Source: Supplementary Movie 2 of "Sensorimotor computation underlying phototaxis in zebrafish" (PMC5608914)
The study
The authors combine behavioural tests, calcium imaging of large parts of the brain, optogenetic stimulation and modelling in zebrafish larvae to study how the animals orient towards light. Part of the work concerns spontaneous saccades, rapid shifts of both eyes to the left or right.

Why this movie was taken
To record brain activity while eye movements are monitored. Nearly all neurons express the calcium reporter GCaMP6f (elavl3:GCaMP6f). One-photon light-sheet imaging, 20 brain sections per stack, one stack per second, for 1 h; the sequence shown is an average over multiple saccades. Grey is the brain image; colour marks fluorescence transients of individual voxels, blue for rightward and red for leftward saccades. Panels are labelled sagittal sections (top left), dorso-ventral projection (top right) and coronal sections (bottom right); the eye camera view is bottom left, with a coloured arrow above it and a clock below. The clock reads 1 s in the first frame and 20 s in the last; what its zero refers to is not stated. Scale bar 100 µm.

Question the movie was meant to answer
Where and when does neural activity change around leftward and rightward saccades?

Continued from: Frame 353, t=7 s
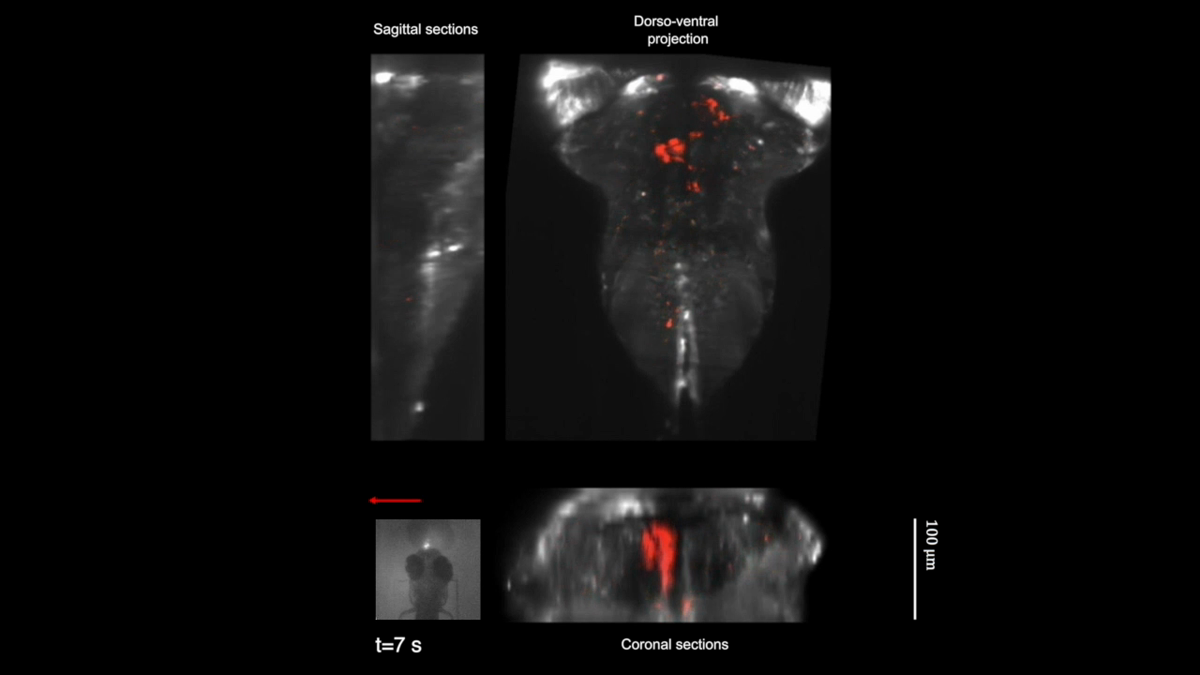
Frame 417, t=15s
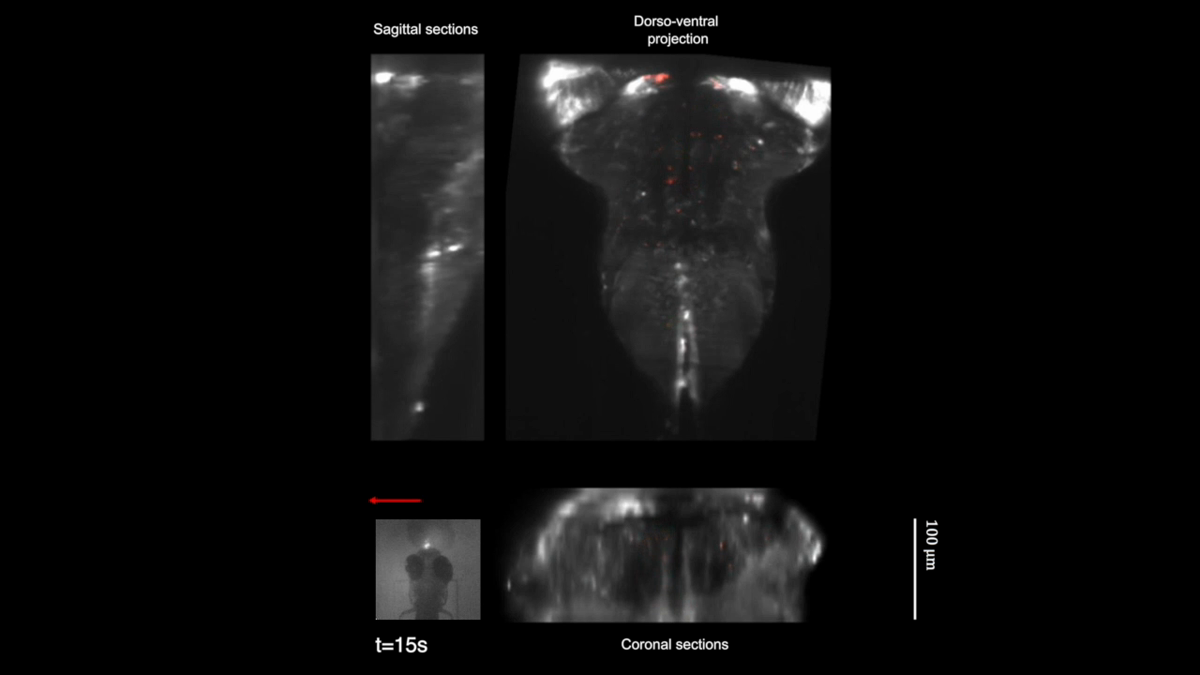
The leftward state runs down again in the same averaged cycle, and its members do not lose drive together. The right rostral group leads, weakening by 9 s and almost gone by 13 s. The left anterior column is about half its peak by 9–10 s, lingers to 11 s and is nearly gone by 14 s, while the left caudal spot lingers faintly to about 14 s. The rostral group's place, opposite the saccade and ahead of the columns, suits contraversive rhombomere 1 neurons (PMC8260785), and its early fall could reflect slow decay of eye-position drive, though the eyes show no clear drift. The column's long decline still fits prolonged firing that fails through adaptation.

As the column empties, a group just left of the midline, slightly caudal to the column, grows steadily from about 13 s and is the clearest rising signal within the hindbrain at 15 s. A fainter spot right of the midline also brightens from about 11 s, while rostral-margin signal builds on both sides. Neurons on either side may be ramping toward the next saccade, but these few voxels sit near the display threshold, and averaging unequal intervals could also spread the next burst backward.

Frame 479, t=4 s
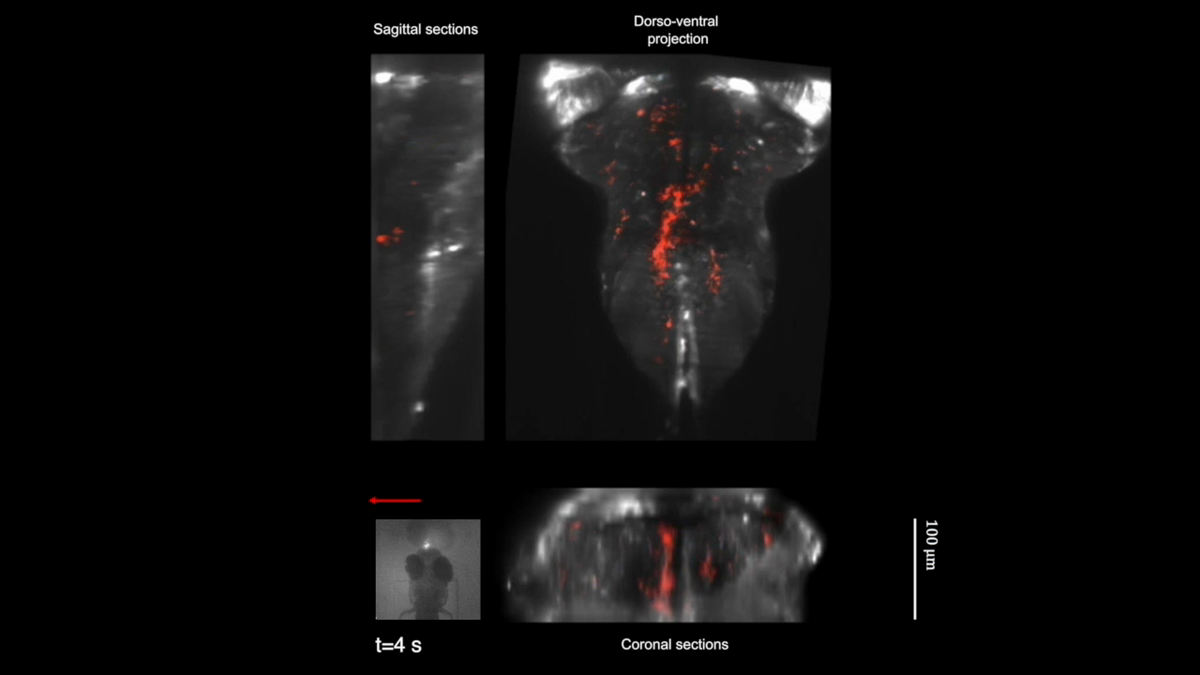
The network again passes from the rightward to the leftward state in the replayed cycle. The right columns are fullest at 17–18 s, withdraw dorsally by 20 s and are reduced to remnants at 2 s; lateral cells, mainly on the left, have largely faded by 18 s. Each column therefore falls to about a tenth of its peak some two to three seconds before the opposite saccade. The left one stays active several seconds longer, but its whole state also lasts longer, about 12 s against 8 s, so the decline tracks the interval. Column shutdown may release the opposite side, but averaging saccades of differing intervals could create the same gap and asymmetry.

A ventral group just left of the midline appears at 17 s and is gone by 20 s. It mirrors the right ventral group of the leftward state, so both may be brief crossed premotor activity. From about 2 s the small dorsal group in the caudal hindbrain brightens ahead of the leftward saccade, as a pre-saccadic build-up would.

At 4 s the left caudal chain again dominates, before the anterior column is fully active.

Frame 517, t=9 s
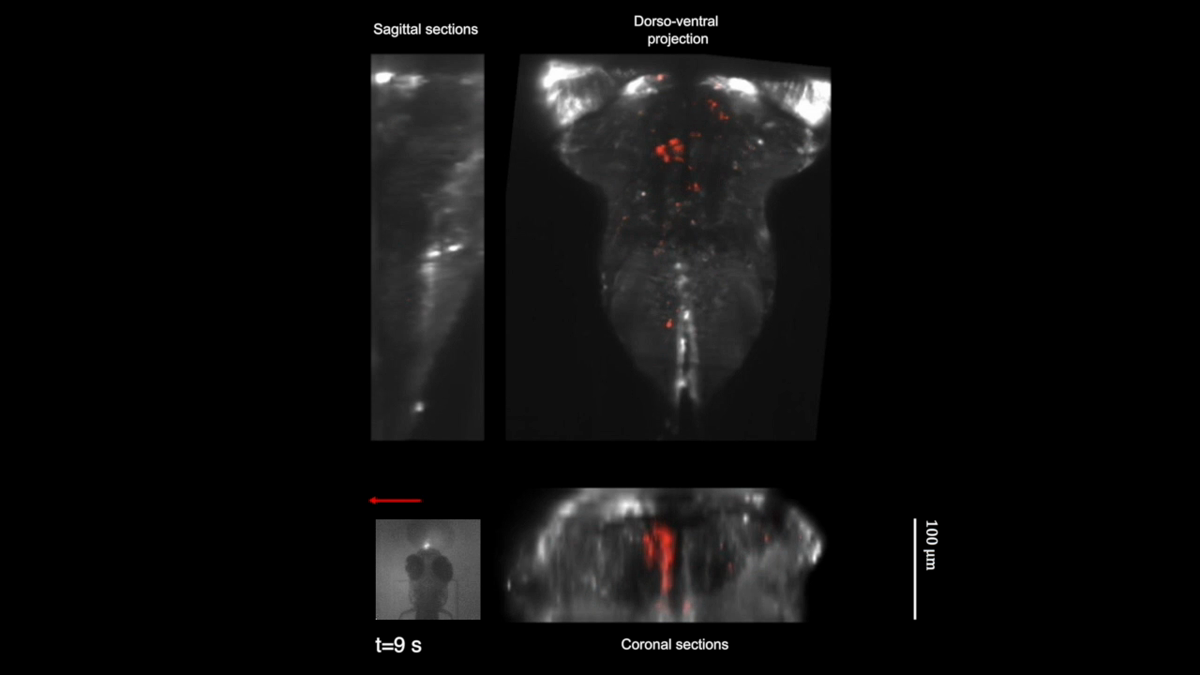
The leftward network again passes from a brief, broad burst to a small set of persistent neurons, within the same replayed cycle. The midline-to-left chain loses about half its signal and the right caudal group nearly all of it by 5 s, and the chain is largely gone by 6 s. Over the same step the left anterior column and right rostral group become strong. Recurrent excitation probably sustains the column after the burst ends.

The left caudal spot swells into a cluster at 5 s, one image after the chain, then shrinks to one focus that remains at 9 s. Its persistent part could belong to an eye-position integrator: other work places ipsiversive integrator neurons in rhombomeres 7–8 (PMC8260785), though the one visible focus cannot establish this. The right rostral group is already sparse at 9 s, while the column keeps about half its peak signal and the eyes show no clear return. Differences in firing, calcium decay or display threshold could explain these unequal durations.

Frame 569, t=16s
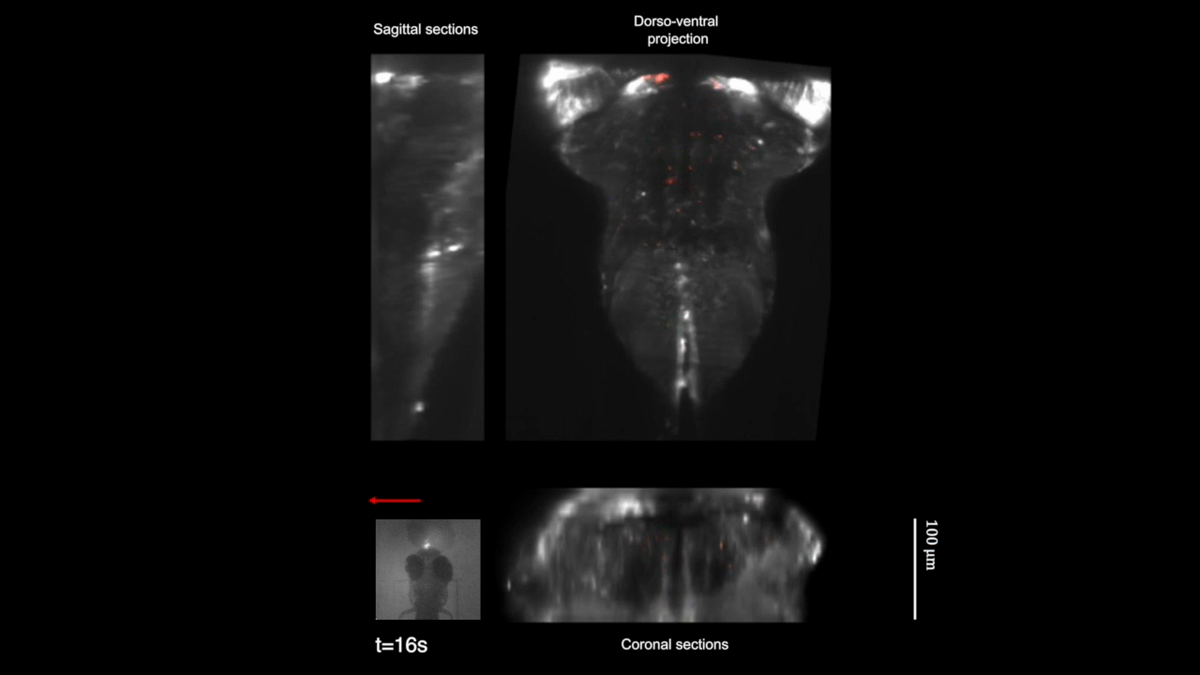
The leftward state runs out, leaving the anterior columns almost silent just before the opposite saccade: even as the clock reads 16 s, the arrow still points left, the eyes have not clearly turned back and the right columns are inactive. The left anterior column changes little between 9 and 11 s, at about half its peak, has lost its ventral end by 12 s, and is reduced to dorsal flecks by 14–15 s. This ventral-first failure could mean that ventral cells adapt sooner or receive weaker recurrent drive, though a display threshold would also remove weaker signals first.

The right rostral group is already down to about a quarter as the clock reads 10–11 s, and is lost by 13 s while part of the column remains. Its lead over the column is between one and three seconds, depending on whether signal strength or active area is compared, so separate decay mechanisms are possible but not secure. The left caudal spot dwindles over the same seconds.

Rostral-margin cells strengthen, mostly on the left, right up to the switch, and so does a small group just left of the midline, slightly caudal to the column. Either could signal build-up between saccades; the midline group resembles the contraversive pre-saccadic neurons known near the midline (PMC8260785), but nothing shows that it triggers the next one.

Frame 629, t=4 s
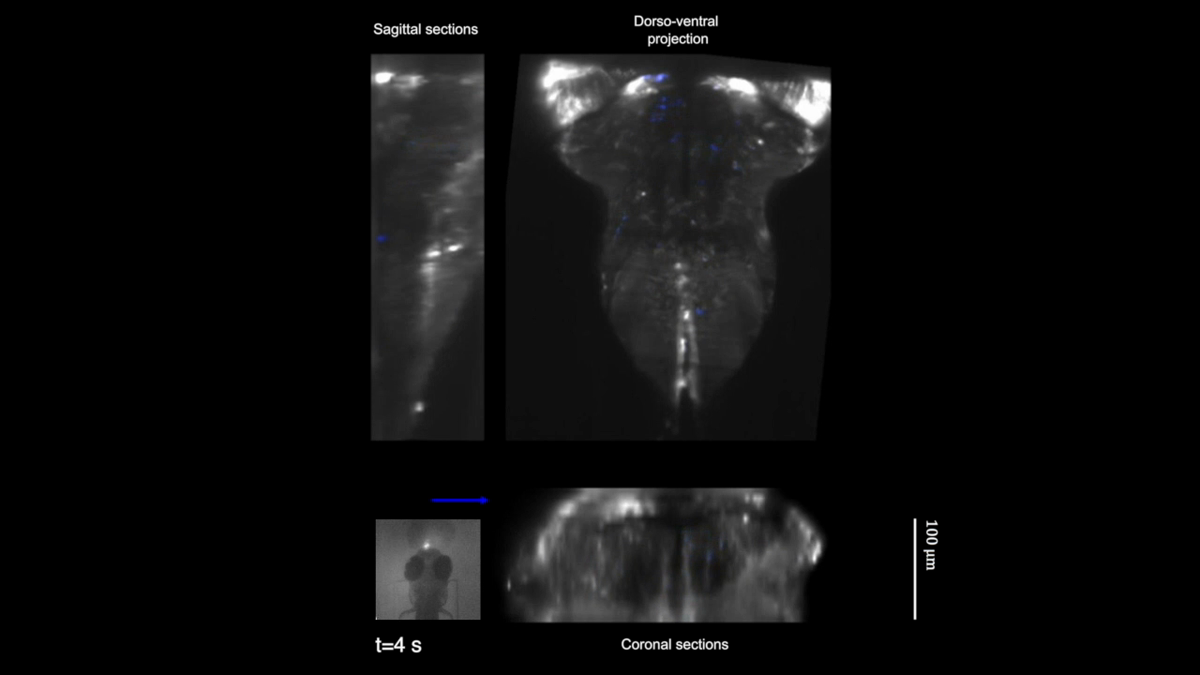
The rightward state begins and then runs down in the same replayed cycle, faster than the leftward one. The caudal right-sided chain and left lateral cells are visible at 17 s but mostly gone by 18 s, consistent with brief saccade-related firing. The right anterior columns stay full at 18 s, lose their ventral part by 20 s, pass half their peak as the clock returns to 1 s, and shrink to flecks by 4 s. The left column takes longer in seconds but a similar share of its longer state, so this difference need not mean weaker recurrent drive on the right; it may follow the interval between saccades, real or set by averaging.

Remnants of both right columns are still clear at 2 s. From then on a small dorsal group in the caudal hindbrain brightens as the columns empty, before any eye reversal, and could be building toward the next saccade.

The left rostral group is densest around 18 s, after the burst, and still outlasts the columns at 4 s. That fits eye-position signals in contraversive rhombomere 1 neurons (PMC8260785) while the eyes drift back only slightly, but slow calcium decay remains possible.

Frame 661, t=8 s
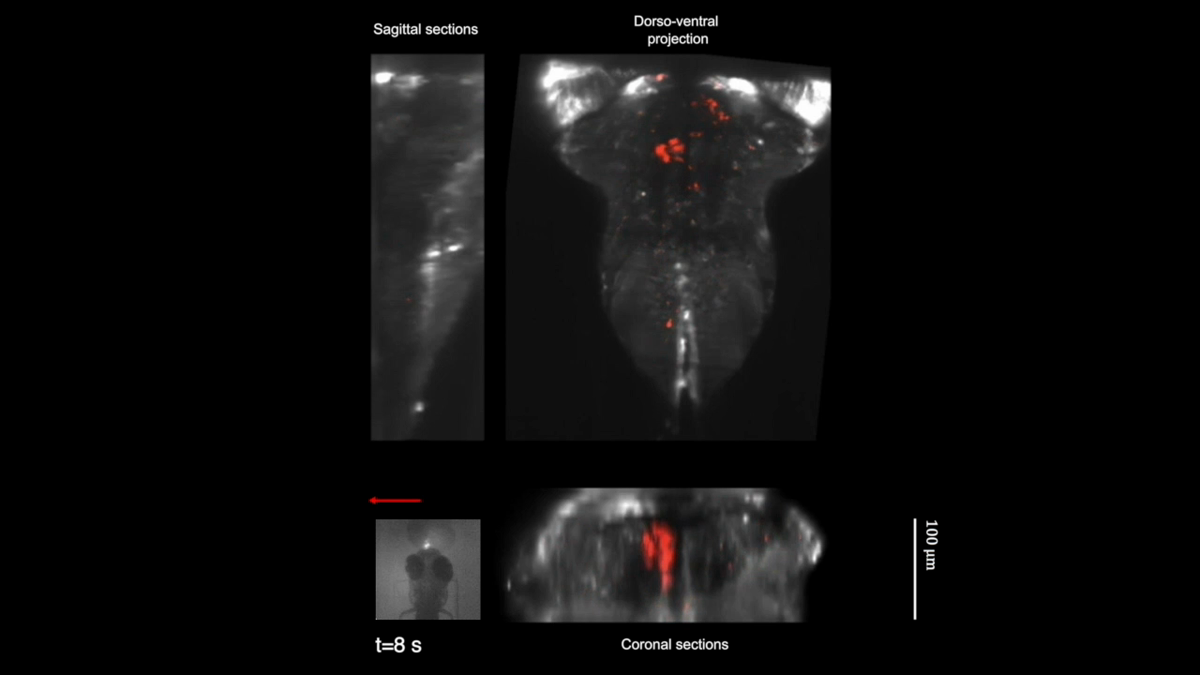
The network commits to the leftward state in stages. When the arrow and eyes reverse at 4 s, the dense caudal chain is accompanied by a mid-depth group on the right, consistent with a premotor burst. The small dorsal group that was already active just before the reversal expands at the switch and is nearly gone by 5 s, so part of the burst seems to grow out of a pre-saccadic focus. By 5 s the right caudal group has nearly gone, the chain is thinner, and the left anterior column has gained thickness and a second, lateral limb. Lateral cells on the right and a ventral group beside the midline peak then too, so they probably form a second wave of movement-related or crossed premotor activity.

The left caudal cluster is swollen at 5 s. By 8 s the column persists, thinning ventrally, probably through recurrent firing, while the right rostral group is already sparser.

At the switch, left rostral cells carry more signal than just before it. Residual calcium alone is therefore a weaker explanation, and brief activation is more likely.

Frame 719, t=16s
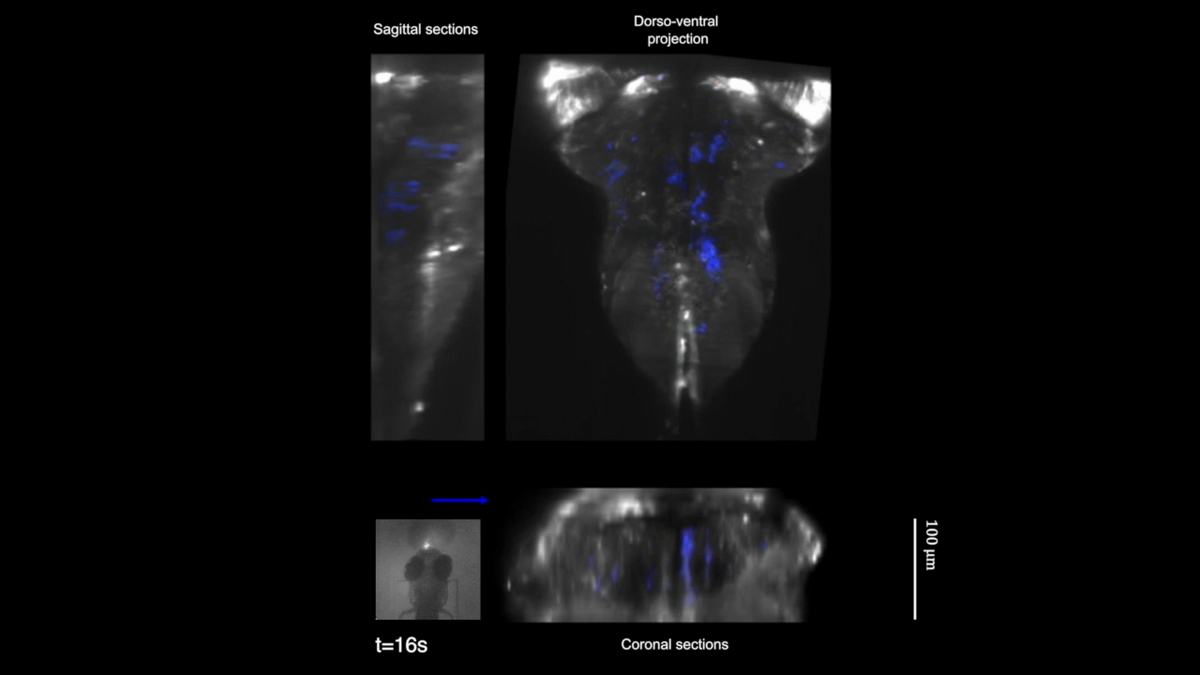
The network lets the leftward state expire and then flips right, recruiting the right side broadly. The left anterior column is at about half its peak by 9–10 s, thins by 12 s and is nearly gone by 14 s, a gradual run-down with a shoulder. At 16 s the arrow and eyes have reversed, and the caudal right-sided chain is the strongest signal. The right anterior columns already span much of the hindbrain's depth but are thin, as expected if recurrent excitation is still building there.

Left lateral cells are active at 16 s, and so is a group just left of the midline, slightly caudal to the columns. The same small group had been brightening since about 13 s, so it probably starts before the saccade and joins the burst. Its mirror group, right of the midline, fires at the leftward switch and is still visible at 12 s, too long for a purely brief premotor burst. Being opposite the saccade and near the midline, both resemble contraversive neurons with pre-saccadic activity (PMC8260785).

The left rostral-margin signal, strong at 14 s, shrinks to a trace after this switch, as it did at the leftward one. That fits between-saccade activity reset by either saccade, though causation remains untested.

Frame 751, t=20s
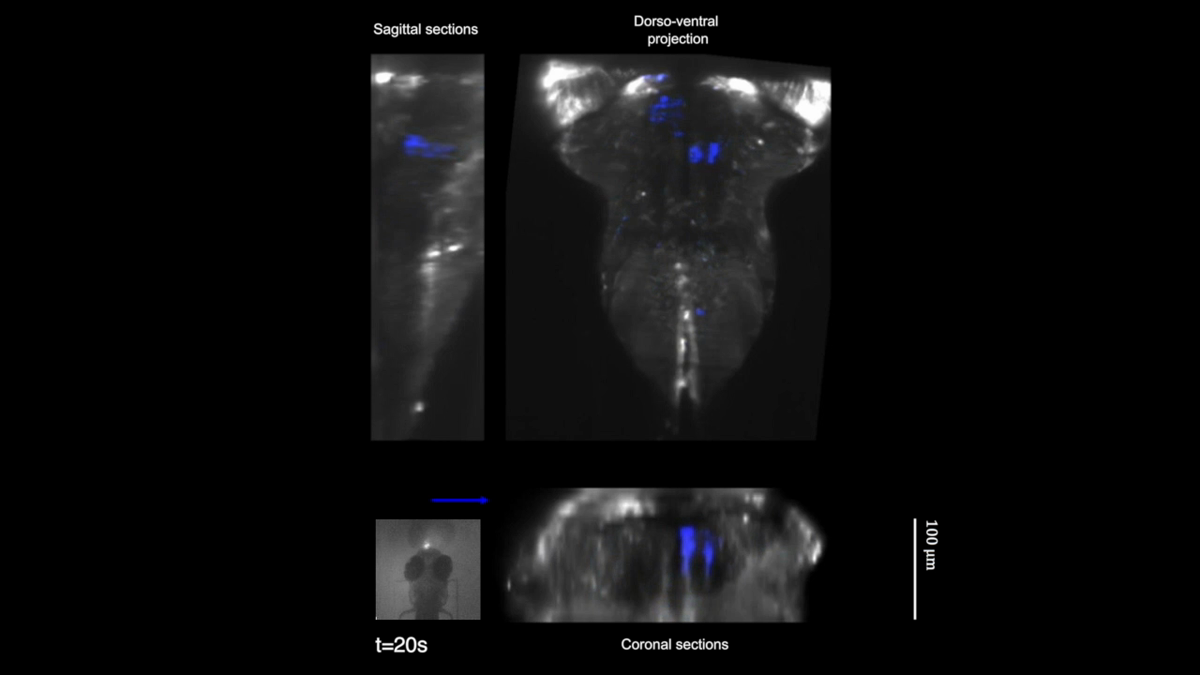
The network hands over from a brief saccade-linked burst to sustained right-sided activity, still within the replayed cycle. By 17 s the caudal chain has lost more than half its signal while both right anterior columns have thickened, consistent with recurrent excitation building on transient drive, although a shared trigger remains possible. Left lateral cells peak then and dwindle by 18 s. The columns keep their dorsal activity to 20 s but lose their ventral ends, so this state again starts shrinking within about three seconds.

In coronal section, ventral cells left of the midline light up only at 17 s, so they are a different population from the more caudal left midline group active at 16 s. The persistent right caudal focus also lies slightly rostral to the one active at 16 s, suggesting separate burst and sustained cells.

The left rostral group emerges at 17 s and persists. The left rostral-margin signal is clear again by 18–19 s, a rapid recovery that fits brief suppression at saccades better than slow build-up alone.

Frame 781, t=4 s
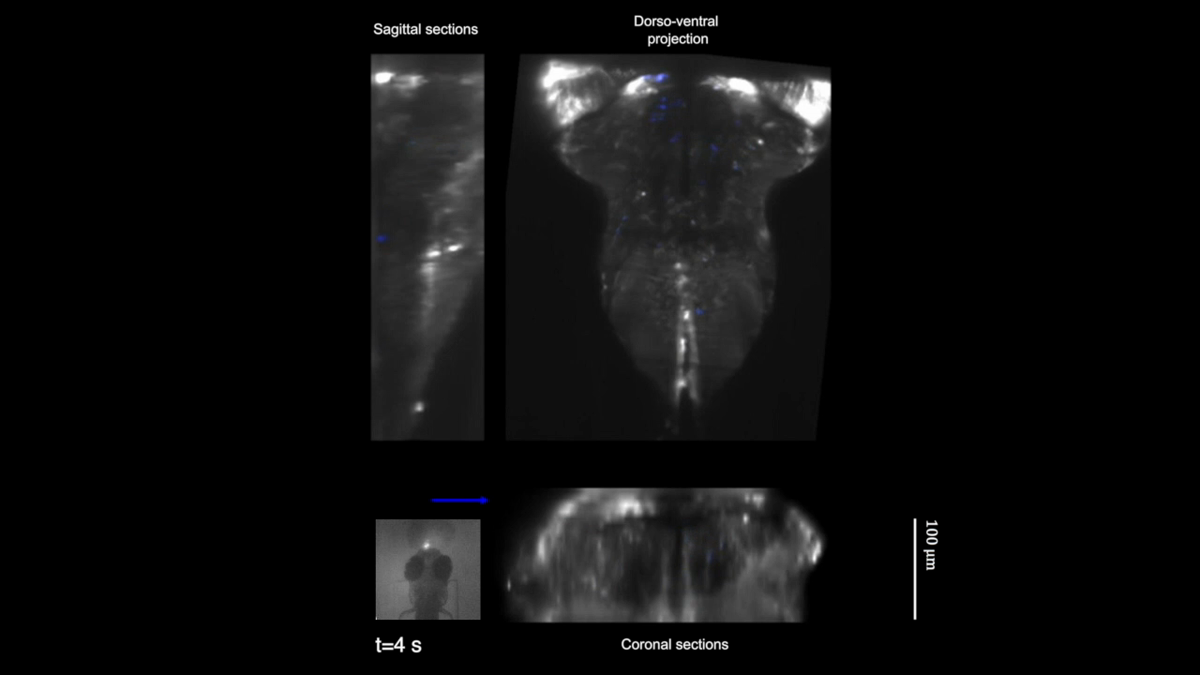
The rightward state burns out again in the replayed cycle: as the clock first reads 4 s, the arrow still points right, the eyes show no reversal and the left column is silent. The right anterior columns have about half their peak signal as 1 s begins and lose most of the rest over about two seconds, leaving only flecks by 3 s. This resembles the left column's decline compressed into a shorter state, so prolonged firing may adapt to failure on both sides, or the decline may simply scale with the time to the next saccade.

The medial column withdraws dorsally while the lateral one keeps a mid-depth remnant, so the two may be separate subgroups; in other work the medial cluster is glutamatergic and the lateral one mainly GABAergic (PMC4841782). The left rostral group also thins markedly by 4 s, as the eyes drift back slightly, so it could still carry a fading eye-position signal. The right caudal focus and left rostral-margin signal persist.

One signal grows while the rest fades: a compact group at the dorsal margin of the caudal hindbrain brightens from about 2 s to the switch. It may be preparing the leftward saccade, so the end of this state is probably not a purely silent gap.

